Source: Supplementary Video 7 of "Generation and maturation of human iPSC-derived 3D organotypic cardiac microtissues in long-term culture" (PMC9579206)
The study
The authors differentiate human induced pluripotent stem cells towards heart lineages in a flat monolayer, dissociate them on day 15 and let them aggregate without a scaffold in low-attachment wells. They keep these 3D cardiac microtissues (hOCMTs) in long-term culture and test their cell types, structure, metabolism and drug responses.

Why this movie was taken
It is the before-drug recording (0 µM verapamil, t=0) of a pair; the other recording is with 1 µM verapamil, a calcium channel blocker. The culture is about day 50. Imaging is transmitted light on a confocal microscope at 37 °C and 5% CO2, in greyscale, with no fluorescent marker shown; dense tissue looks dark. There is one panel. The methods give recordings as equivalent to 60 frames per second for 15 s; no clock is printed, and many frames in this file are repeats. Scale bar 200 µm. Which of the study's two stem cell lines was used here is not stated.

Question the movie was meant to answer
What contractile activity, if any, does the microtissue show before verapamil, and at what rate and amplitude?

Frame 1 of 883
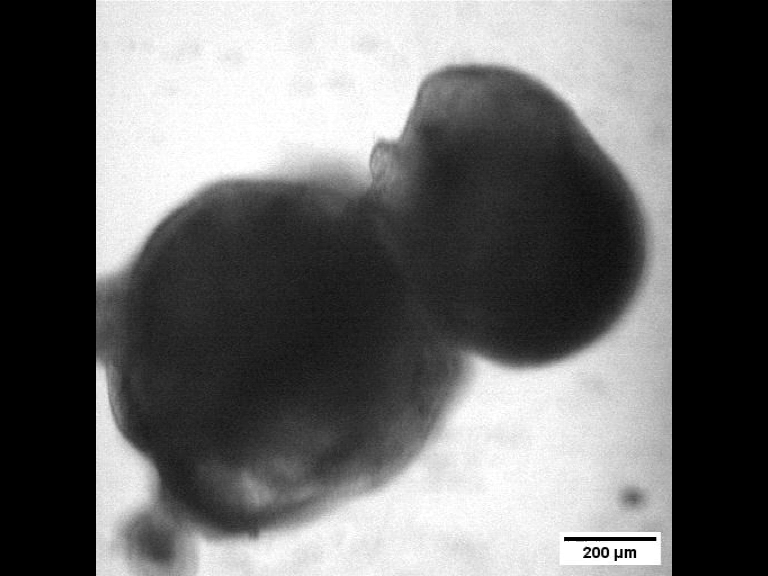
This is a self-assembled human cardiac microtissue, about 50 days old, in which iPSC-derived cardiomyocytes are packed together, probably with stromal and other non-muscle cells. It has two broadly joined lobes that may be fused aggregates or one aggregate that grew unevenly: a smaller one about 0.5 by 0.65 mm and a larger one about 0.75 mm across, with small rounded outgrowths on its far side, one of them cut off by the field. Both lobes block most of the transmitted light, as thick, compact tissue would. The paler cap on the smaller lobe and the translucent margin of the larger one must be thinner or looser, perhaps matrix-rich or fluid-filled, and a small thin-walled bleb sits in the cleft between them.

In cardiomyocytes generally, spontaneous depolarisation opens L-type calcium channels. The entering calcium triggers further release from the sarcoplasmic reticulum, sarcomeres shorten, and calcium removal lets them relax. Gap junctions spread the impulse, so a coupled tissue contracts as a unit. Verapamil blocks L-type channels, so this drug-free recording sets the baseline rate and amplitude against which weakening or slowing can be judged.

The tissue is intact, with smooth, continuous outlines and little loose debris, but one frame cannot tell whether it is relaxed or mid-contraction. Beating should appear as repeated displacement of the free edges of one or both lobes, and whether the two move in step will hint at mechanical or electrical coupling.

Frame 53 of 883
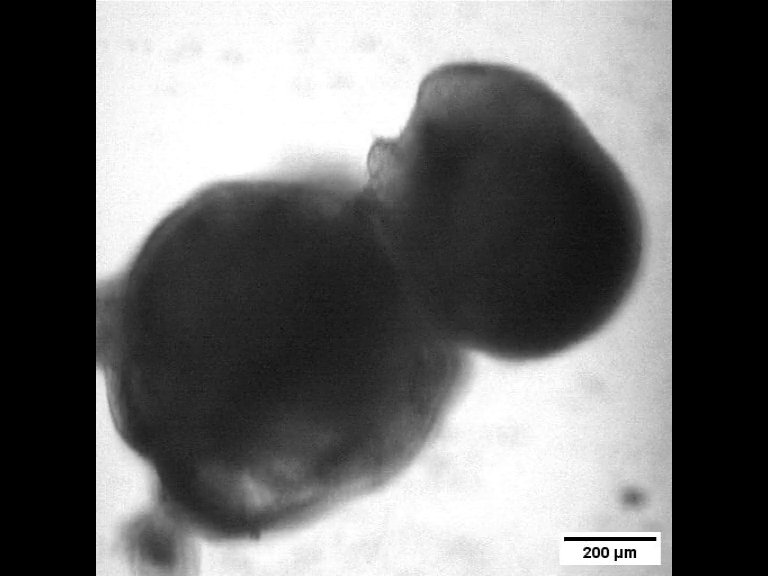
The microtissue rests for most of this interval, then begins a contraction, so it beats spontaneously before verapamil. The smaller lobe holds its outline through about frame 44, roughly 0.7 s at the stated 60 frames per second, then by frame 53 its free lower border has pulled up by about 15 µm and its outer side inward by about 10 µm. Debris beside it stays put, ruling out stage drift, and frame 1 can now be read as relaxed.

An onset within about 0.15 s fits a conducted action potential recruiting many cardiomyocytes almost together, with calcium release driving sarcomere shortening, though neither voltage nor calcium is measured. The lobe's far cap rises slightly, so it tilts as well as shortens, and the bleb in the cleft changes shape as it is dragged along. The larger lobe shifts only a few micrometres, perhaps by passive recoil or a weak contraction of its own. Peak amplitude and rate cannot be read yet.

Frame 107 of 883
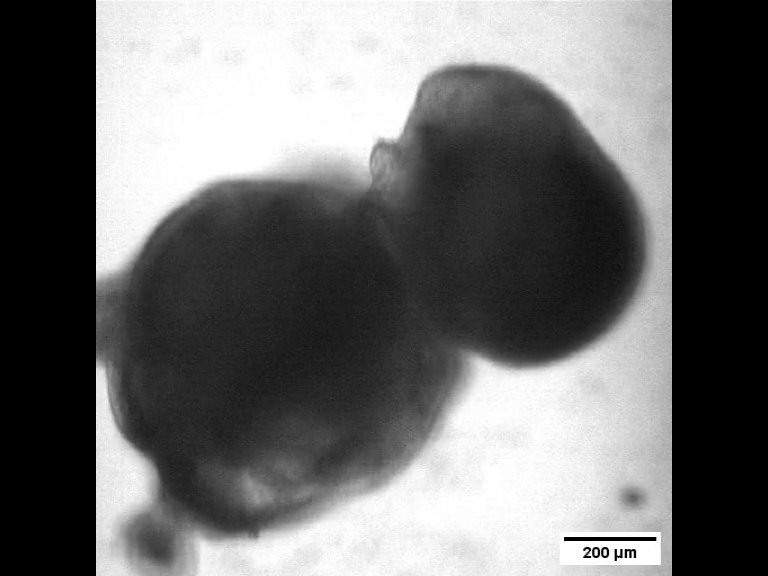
The microtissue relaxes and then stays at rest, completing one twitch. The free lower border of the smaller lobe moves back down by about 15 µm and its outer side moves out by about 10 µm, reversing the earlier pull, while the cap and bleb settle back with it. More than half the return is done by frame 62 and nearly all by frame 71, about 0.3 s after frame 53.

This quick, then tapering return fits calcium being pumped into the sarcoplasmic reticulum by SERCA and extruded by sodium–calcium exchange, with titin and matrix recoil helping to re-lengthen the tissue; none of these is measured here. The larger lobe again shifts only a few micrometres, leaving passive recoil and weak contraction both possible.

No second beat appears through frame 107. The pacemaking cells are probably still drifting toward threshold, so the beat interval exceeds about 0.9 s, a rate below roughly 67 per minute. The visible excursion, at least 15 µm, is only 2–3% of the lobe's length.

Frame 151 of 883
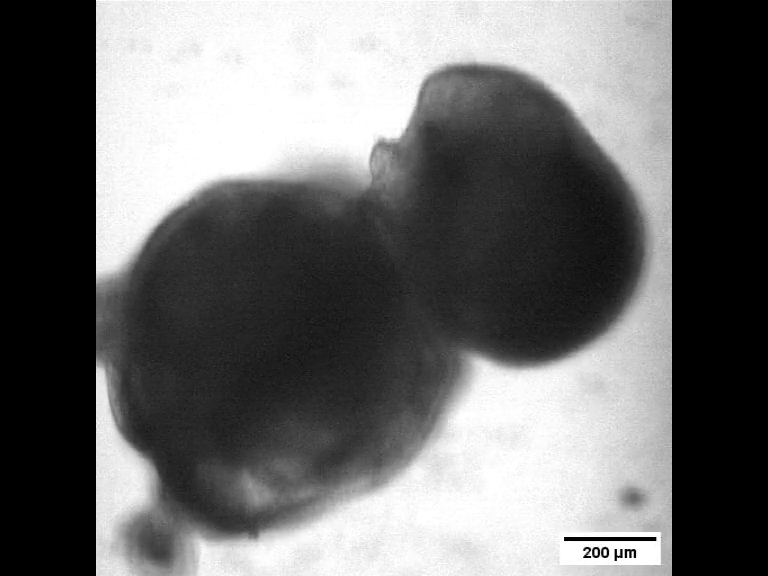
The microtissue stays in diastole for almost all of this interval, then begins a second contraction at its very end. The smaller lobe's free border, cap and cleft bleb hold their relaxed positions until about frame 149. By frame 151 the free border has risen by about 2–2.5 µm and the outer side has moved inward by a similar amount, small but well above the jitter of the resting outline. Rest lasted about 1.3 s after relaxation was nearly complete, and the two onsets are about 104 frames apart, or 1.7 s. One interval gives a provisional rate near 35 per minute if the stated frame timing holds.

During such a pause, iPSC-derived cardiomyocytes typically depolarise slowly through pacemaker current and sodium–calcium exchange until calcium channels reopen; that probably happened here, but silently, since transmitted light shows only movement. No partial twitch or after-contraction interrupted the rest, so there is no mechanical sign of spontaneous calcium release between beats. The larger lobe is also still during the pause, which argues against a faster rhythm of its own, although weak contraction in step with its partner remains possible.

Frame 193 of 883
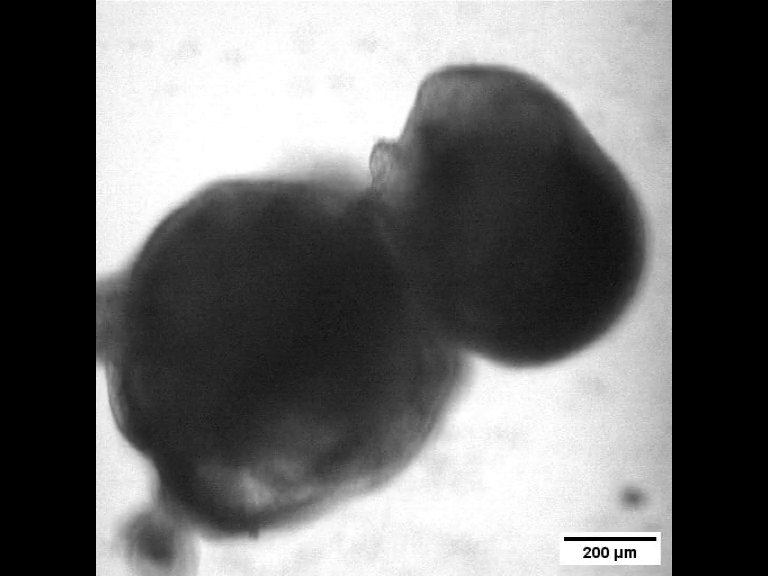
The microtissue completes the contraction begun at frame 151, so it has now fired two full twitches and the first was part of a repeating rhythm. The smaller lobe's free lower border is pulled up by about 15 µm by frames 157–159, with its outer side drawn inward. By frame 165 it has recovered roughly 40% of that distance, by frame 167 half, and by frame 172 it is more than 80% relaxed, a time course much like the first beat.

The two beats are about 104 frames apart, or 1.7 s, giving a provisional baseline near 35 per minute from a single interval. The amplitudes match to within a few per cent. Such a repeat probably reflects a pacemaking region depolarising to threshold again and recruiting coupled cardiomyocytes, with sarcoplasmic calcium stores refilled during the pause. The lobe then settles and stays in diastole through frame 193. The larger lobe's upper edge dips by 3–4 µm in step with the twitch, but it shows no beat at any other time.

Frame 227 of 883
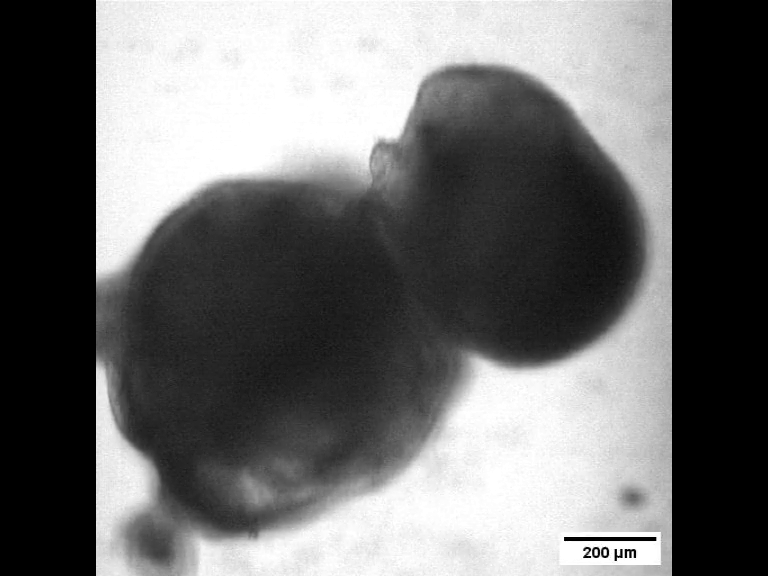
The microtissue stays in diastole, with no contraction in this 0.6 s. The smaller lobe's free border and outer side, the cleft bleb and the larger lobe all keep their relaxed positions. Rest since the second twitch has now lasted about 0.9 s, which is expected if the first interval of roughly 105 frames is typical: the next beat would be due near frame 263, so this pause neither supports nor weakens the estimate of about 34 per minute.

The flat resting outline, with no slow inward creep, suggests that the lobe relaxes fully between beats, with cytosolic calcium probably low enough to leave little active sarcomere tension. Pacemaking cells are probably still depolarising towards threshold, which movement cannot reveal. A clearly earlier or later third beat would point to an irregular rhythm.

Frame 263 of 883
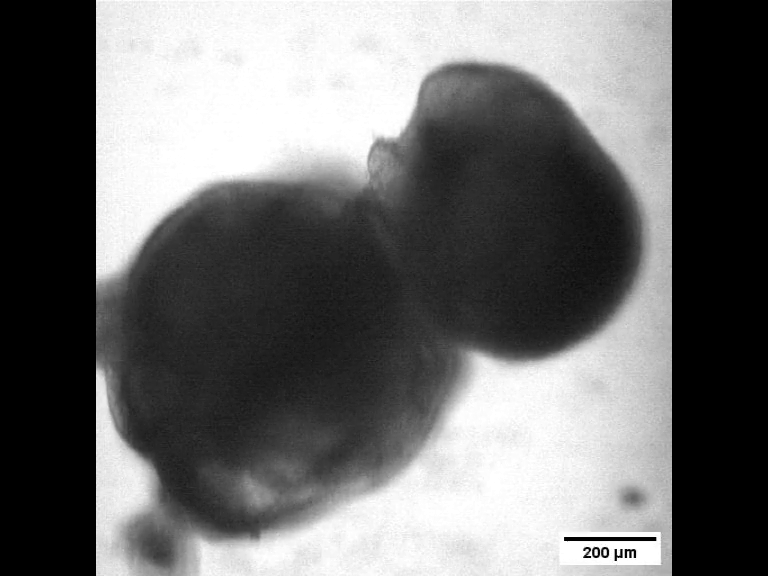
The microtissue fires its third twitch close to when it was due, which supports a regular pacemaker. The smaller lobe stays relaxed through frame 257, and by frame 263 its free lower border has pulled up by about 15 µm and its outer side inward by 7–8 µm. The onset is again about 105–110 frames after the previous one, so two successive intervals now fit a baseline near 34 beats per minute.

The shortening develops within about 0.1 s, tightening the earlier limit and implying at least 150 µm/s at the free border. Such speed probably reflects near-synchronous calcium release in well-coupled cardiomyocytes. The excursion matches the first beat's, so there is no sign of fading force, although frame 263 may not be the peak. The cap rises and the bleb shifts with the lobe as before, while the larger lobe moves only a few micrometres in step, still either dragged or weakly contracting.

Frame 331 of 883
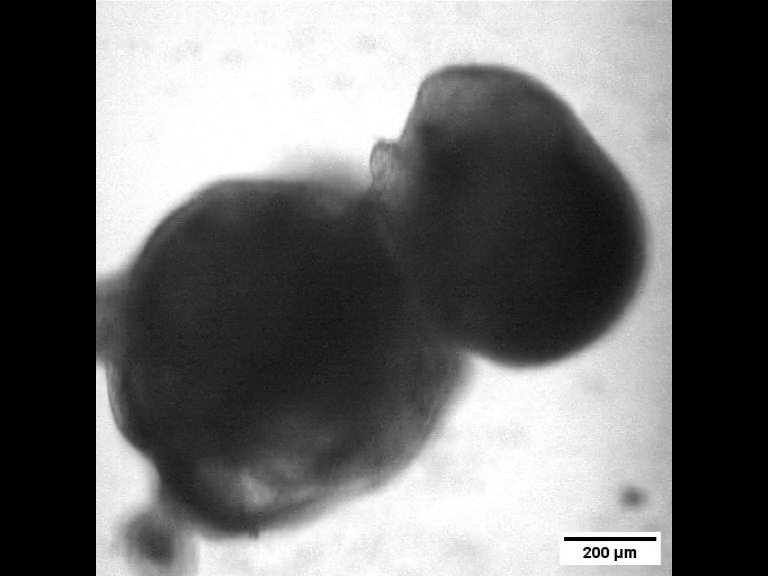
The microtissue relaxes from its third twitch and rests, so three beats have now run a similar course. The smaller lobe's free lower border regains well over half of its roughly 15 µm excursion by frame 274 and is essentially back by frame 286, about 0.4 s after the contracted frame, as its outer side moves out and the cap and bleb settle back. The fast, then slowing return again fits calcium removal and elastic recoil.

The twitch, from after frame 257 to about 286, lasts roughly 0.5 s or less, leaving the tissue at rest for about 70% of each 1.7–1.8 s cycle. That long diastole probably allows full calcium clearance and store refilling: the lobe returns to the same outline, with no residual shortening and no extra twitch through frame 331. The larger lobe again shows no independent beat. At the present rhythm, the fourth contraction would be due near frame 370.

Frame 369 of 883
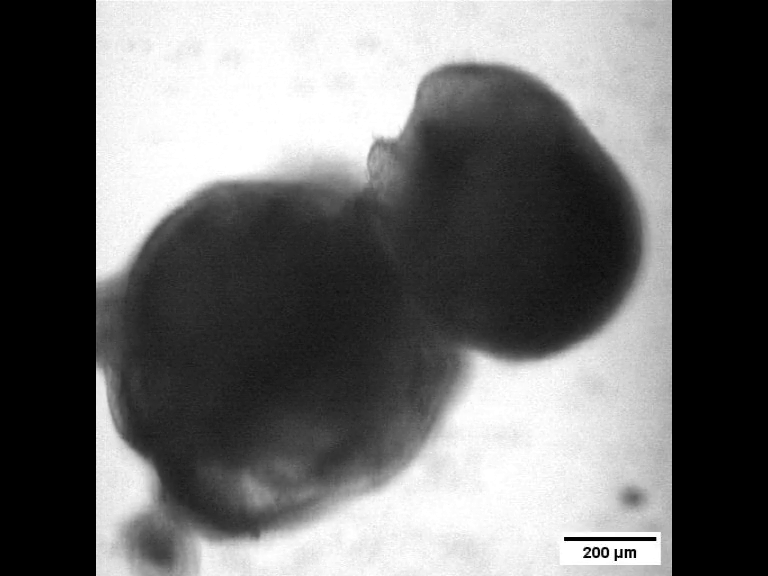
The microtissue rests, then fires its fourth twitch on schedule. The smaller lobe holds its relaxed outline through frame 357. By frame 363 it has already made over two thirds of its movement, and the contraction peaks near frame 367, with its free lower border pulled up by about 15 µm and its outer side inward by about 7–10 µm. By frame 369 it is just past that peak. The cap rises and the cleft bleb is dragged along as before, while the larger lobe shifts by only a few micrometres.

Onset falls about 102 frames after the third. Averaged over all three intervals, the cycle is 104–105 frames, about 1.7 s, a baseline of 34–35 beats per minute at the stated frame timing. This regularity probably reflects one dominant pacemaking region that captures the coupled cardiomyocytes each cycle. The free border again reaches at least 150 µm/s on the upstroke, and both speed and excursion match the earlier beats, so recruitment of the coupled cardiomyocytes is probably just as synchronous as before.

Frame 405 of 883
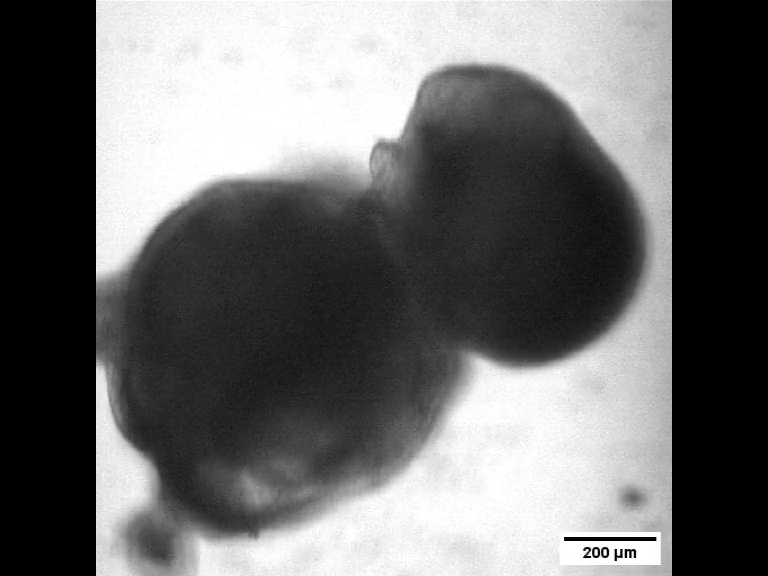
The microtissue completes its fourth twitch and returns to diastole, so relaxation is as repeatable as the rhythm. The smaller lobe's free lower border has regained more than half its excursion of about 15 µm by frame 375 and is essentially back by frames 381–387, 0.2–0.3 s after frame 369, while its outer side moves out by about 7–9 µm and the bleb settles back. Calcium removal and elastic recoil probably drive this return, as before. The twitch again lasts about 0.4–0.5 s.

The lobe shows no residual shortening or after-contraction through frame 405, and the larger lobe has no beat of its own. A fifth beat would be due near frames 465–475.

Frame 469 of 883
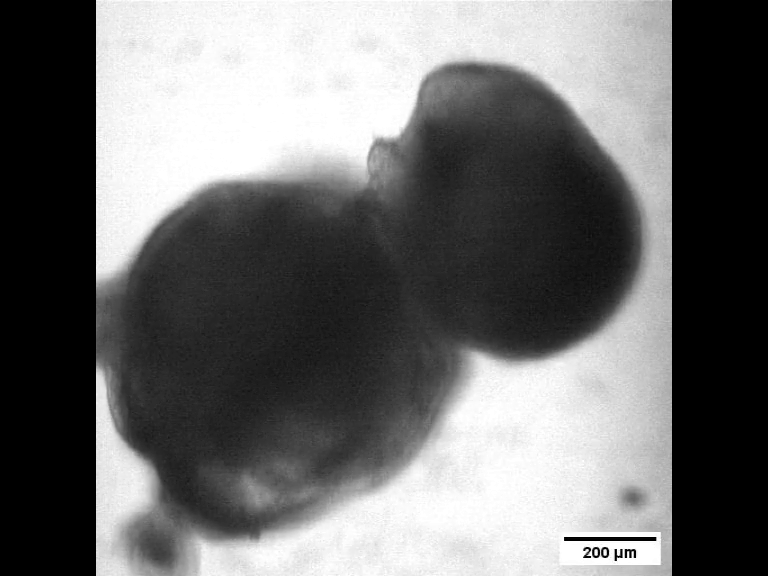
The microtissue rests, then fires its fifth twitch on schedule. The smaller lobe keeps its relaxed outline through frame 458, but by frame 469 its free lower border has risen by roughly 10–15 µm and its outer side has moved inward by 7–9 µm, while the cap rises and the bleb shifts with it. Amplitude is therefore holding, although this frame may not be the peak. Four intervals still average 101–106 frames, about 1.7 s or 35 beats per minute, consistent with one dominant pacemaking region.

The larger lobe now gives a better clue to its role. Its upper and lower edges both move down by about 5 µm, opposite to the smaller lobe's rise, while free debris nearby stays still. Opposite edges shifting together indicates displacement more than shortening, so this favours passive recoil, probably as the contracting partner pushes and tilts against it. A weak contraction within the larger lobe's opaque interior remains possible, so electrical coupling is still undecided.

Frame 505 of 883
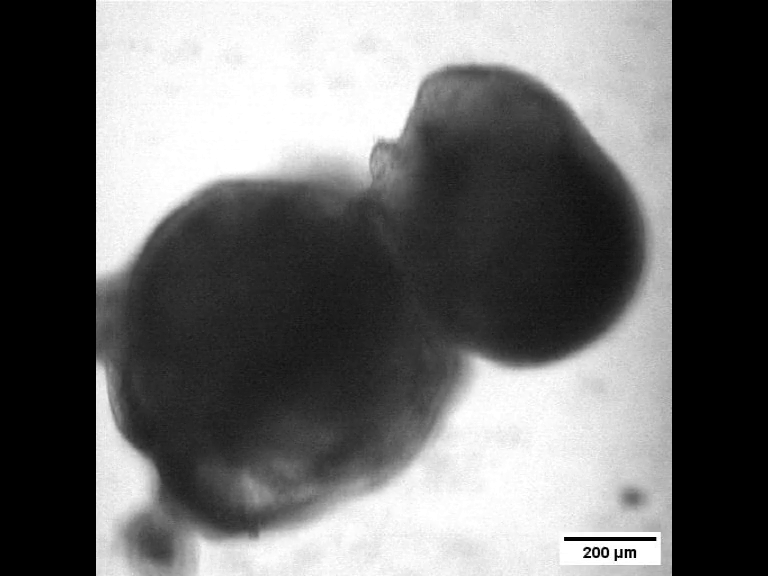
The microtissue completes its fifth twitch and returns to diastole, with the contractile cycle still reproducible. The smaller lobe is at full shortening near frame 471, and by frame 475 it has already begun to lengthen, giving back about a fifth of its excursion. By frame 481 its free lower border has regained about three quarters, and by frames 487–493 it is essentially relaxed, about 0.3 s after the peak. Against this resting outline, the pull-up was about 15 µm and the inward shift of the outer side about 9–11 µm, so there is still no sign of weakening. Calcium clearance and elastic recoil again probably drive the return.

The larger lobe's upper and lower edges both drift back up by about 4 µm as its partner lowers, reversing their earlier displacement together. This supports passive recoil, without excluding weak contraction inside. No after-contraction appears through frame 505; a sixth beat is due near frames 560–575.

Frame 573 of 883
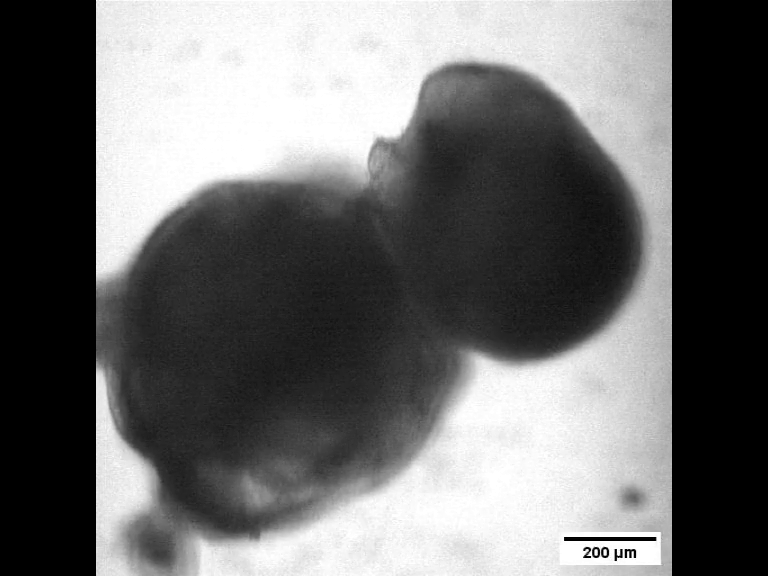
The microtissue rests, then begins its sixth twitch on schedule, so the rhythm has held across five intervals. The smaller lobe keeps its relaxed outline through frame 563 or slightly later. By frame 573 its free lower border has risen by about 11 µm and its outer side has moved inward by 6–8 µm, while the cap rises by about 5 µm and the cleft bleb is dragged toward the larger lobe. The first and sixth onsets are about 524 frames apart, a mean cycle of 104–105 frames, or 34–35 beats per minute at the stated timing. This still fits one dominant pacemaking region that captures the coupled cardiomyocytes each cycle.

The excursion is smaller than the roughly 15 µm of earlier beats, but probably because frame 573 catches the upstroke, with sarcomeres still shortening; this is not yet evidence of weakening. The larger lobe's upper edge again dips by a few micrometres, consistent with passive displacement.

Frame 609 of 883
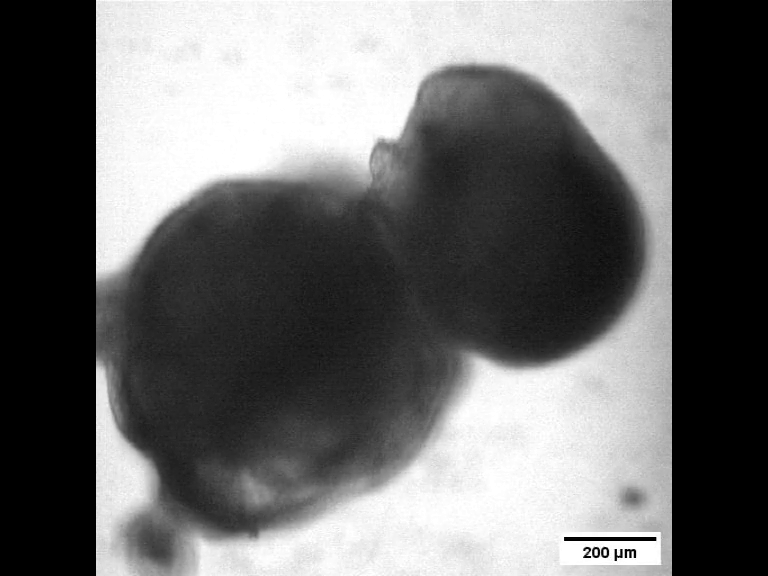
The microtissue finishes its sixth contraction and relaxes, with no loss of amplitude. The smaller lobe is more shortened at frame 579 than at frame 573, confirming that the previous frame caught the upstroke. Measured against the resting outline at frame 609, its free lower border was pulled up by about 13–17 µm and its outer side drawn in by about 7 µm, within the range of the earlier beats. Sustained excursion suggests that sarcoplasmic calcium stores are being refilled between beats, though calcium itself is not visible.

About half the lower border's excursion is recovered by frame 585, most by frame 591, and the last few micrometres by about frame 603, roughly 0.4 s after the sampled peak. This fast-then-tapering relaxation again fits calcium clearance with elastic recoil. No after-contraction follows through frame 609, and the larger lobe shows no independent beat. At the current rhythm, a seventh contraction would begin near frames 665–680.

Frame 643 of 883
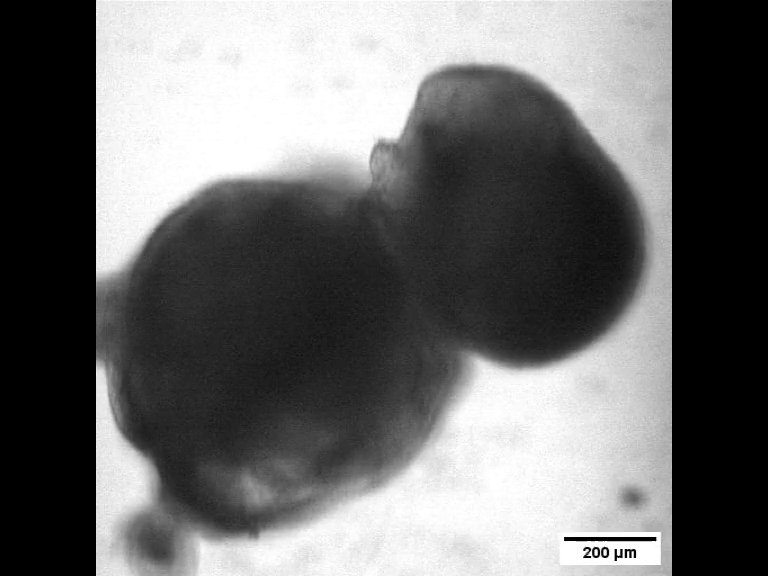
The microtissue stays in diastole for this whole 0.6 s, as its rhythm predicts: the smaller lobe's free border and outer side, the cleft bleb and the larger lobe all keep the outline they had at frame 609. The last few micrometres of relaxation had therefore finished by then, and the lobe holds that length without creeping inward, so any residual sarcomere tension is steady rather than building.

No premature or partial twitch interrupts the pause. After six beats, the movie thus still gives no mechanical sign of the after-contractions that calcium overload can cause in cardiomyocytes, although local calcium release too small to move the border would go unseen. Pacemaking cells are probably depolarising towards threshold, as in earlier pauses. The seventh beat is still expected near frames 665–680, so this rest fits the baseline of 34–35 beats per minute but does not refine it.

